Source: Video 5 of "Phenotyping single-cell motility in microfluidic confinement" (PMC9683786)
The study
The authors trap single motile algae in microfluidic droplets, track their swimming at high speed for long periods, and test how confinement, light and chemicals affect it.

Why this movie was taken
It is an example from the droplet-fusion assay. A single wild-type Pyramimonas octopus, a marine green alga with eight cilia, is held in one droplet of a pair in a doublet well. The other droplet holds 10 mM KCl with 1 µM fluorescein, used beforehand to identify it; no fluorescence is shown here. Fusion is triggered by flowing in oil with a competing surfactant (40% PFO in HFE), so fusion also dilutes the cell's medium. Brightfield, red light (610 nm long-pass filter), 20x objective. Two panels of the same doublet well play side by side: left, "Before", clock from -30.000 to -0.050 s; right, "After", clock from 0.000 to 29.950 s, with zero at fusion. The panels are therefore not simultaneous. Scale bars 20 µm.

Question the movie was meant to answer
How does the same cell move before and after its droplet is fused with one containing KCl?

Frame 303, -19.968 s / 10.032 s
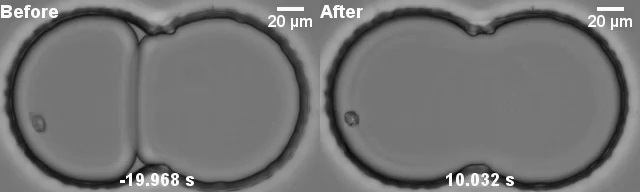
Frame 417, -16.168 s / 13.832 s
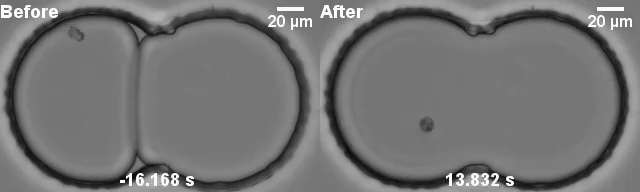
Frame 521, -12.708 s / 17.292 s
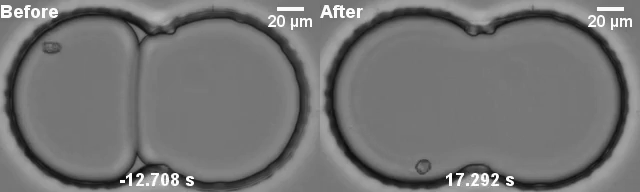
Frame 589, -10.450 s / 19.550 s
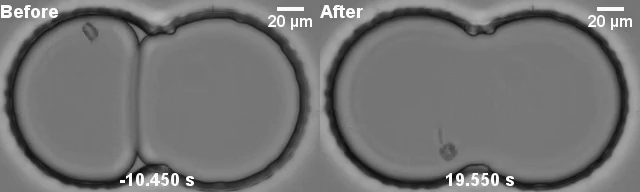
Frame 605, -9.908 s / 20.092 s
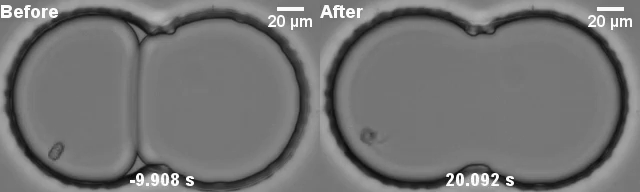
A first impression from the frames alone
Five full-speed rushes, each starting at the outer wall and running the same way along the lower wall. Frames (tracked in the notes): rushes at about 10.5, 11.9, 17.1, 20.6 and 22.1 s reach about 270-440 µm/s within long slow phases, and each follows arrival at the outer wall. Frames 515-521 and 618-669 bracket such trips. Established: touching a cilium can trigger shocks in this species (PMC7616082). Inference: contact may still switch on forceful beating after sustained running has failed, so the motor works and spontaneous run maintenance is what is impaired. Several rushes last 0.12-0.34 s, longer than the shocks under 100 ms described in open medium.

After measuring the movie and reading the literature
Five wall rushes; touch or flow not separated
In one weakened eight-ciliated alga, all five arrivals at the left edge of its fused droplet were followed by a rush the same way along the lower edge at 320-530 µm/s, but this single movie cannot tell whether touch, ordinary swimming along the wall or moving fluid caused it.

Pyramimonas octopus normally swims along its long axis, in forward runs and brief backward shocks. What cannot be tested here comes first: there are no tracers and the cilia are not resolved at contact, so the cause of these rushes stays open.

What is seen, in one cell: after fusion the cell slows to a median 22 µm/s, yet five times it speeds along the droplet edge at peak steps of 320-532 µm/s. All 16 steps above 190 µm/s lie within 9 µm of the wall. All five arrivals at the left outer wall led to a rush, all in the same direction. The first reader's observation therefore holds.

Touch as the trigger is possible. Contact with one cilium can set off a shock in this species, and speed doubled after 4 of 6 arrivals, against 2 of 23 before fusion. Against it, the one visit that began on the lower wall lasted 2.0 s within 9 µm without a rush, although it did not come quite as close as three rush onsets. In four of five rushes the cell was already moving at 60-177 µm/s in the interior, though long cilia could touch before the body. Rushes last 0.13-0.33 s, longer than described shocks, but a train of shocks would look the same at this frame rate.

Circulating fluid is a slightly better single account, about 40%. After 6 s the cell moves rightward at the wall and leftward inside in a closed loop (24 of 26 and 32 of 33 steps, from only about four return legs). The surrounding oil had just been exchanged, cells are known to orbit in droplet vortices, and the paper's KCl cell 4 shows paired loops. But the flow would have to be pulsed, nothing else moves with it, and a filament trails the cell as if it were swimming.

I had leaned on body orientation: in rushes the axis is off the motion by a median 52°, against 15° before fusion. A further test weakened this. The cell is equally misaligned in slower steps after fusion, and its axis turns 50-64° between kept frames. So rushes are not straight axial runs, but turning swimmers are not excluded. Wall-guided swimming remains at about 33%, touch at about 22%.

The paper describes erratic swimming and decay, and plots this trajectory as KCl cell 5 in Figure 7—figure supplement 1 without mentioning rushes. Table 1 shows fusion halves most ions and hardly raises K+, so this is largely a dilution response. Verdict: real movement in one cell, cause undecided.

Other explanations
1. Self-propulsion guided by the wall, no touch sensing (about 33%). For: trailing filament during the approaches; speeds are in the species' run range (300-400 µm/s in white light); the 20.6 s rush is mostly axial; movement began before the wall in 4 of 5. Against: speed jumps only at the wall; one direction 5 of 5.
2. Contact-triggered beating, the first reader's idea (about 22%). For: 5 of 5 left-wall arrivals led to a rush; post-arrival speed doubled 4 of 6 times vs 2 of 23 Before (nominal p = 0.008, arrivals not independent); the 10.5 s rush began 0.4 s after arrival while the cell was slow; contact with one cilium triggers shocks. The pre-arrival movement does not exclude it, because cilia may touch before the body does. Against: 2 s near the lower wall without a rush; rushes outlast the described under-100 ms shocks, and stimulated shocks are described as identical to spontaneous ones. A series of short shocks cannot be resolved here.
3. Tracking or splice artefact (under 3%): excluded by frame views.

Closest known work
Nearest: PMC7616082 (opened): contact with one flagellum triggers shocks under 100 ms in this species. What is left as new: repeated 0.13-0.33 s one-way wall rushes by one cell after ionic dilution, cause unknown.
PMC9683786 (source, opened): same trajectory plotted; rushes not analysed.
PMC8304737 (opened): cells orbit in a droplet vortex, faster away from the centre; imposed flow, not swimming algae.
PMC10206458 (opened): Paramecium reacts to about 10% of contacts, two-thirds of those delayed about 150 ms; another organism, reversals.
PMC9586295 (abstract only): wall contact changes turning and speed in Heterosigma.

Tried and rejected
Steady flow: rejected (slow at the lower wall at 4-6 s). Wall movement in rushes: none found, though the same residual shows the wall settling right after fusion. Tracer search: no moving tracer. Residual circling from Before: no lower-wall bias, and overall more clockwise steps (257 vs 145), opposite to the rushes. Body-axis test: repeated with several thresholds and aspect bins; the difference from Before persists but is not rush-specific, and only about 6-9 rush steps fall in any one bin, so I no longer treat it as strong evidence against swimming. My first submission called this 'probably flow' and an artefact; withdrawn as too strong. First Before track was corrupted by the moving interface and redone. Wall distances are from the cell centre; cilium contact was not measured.

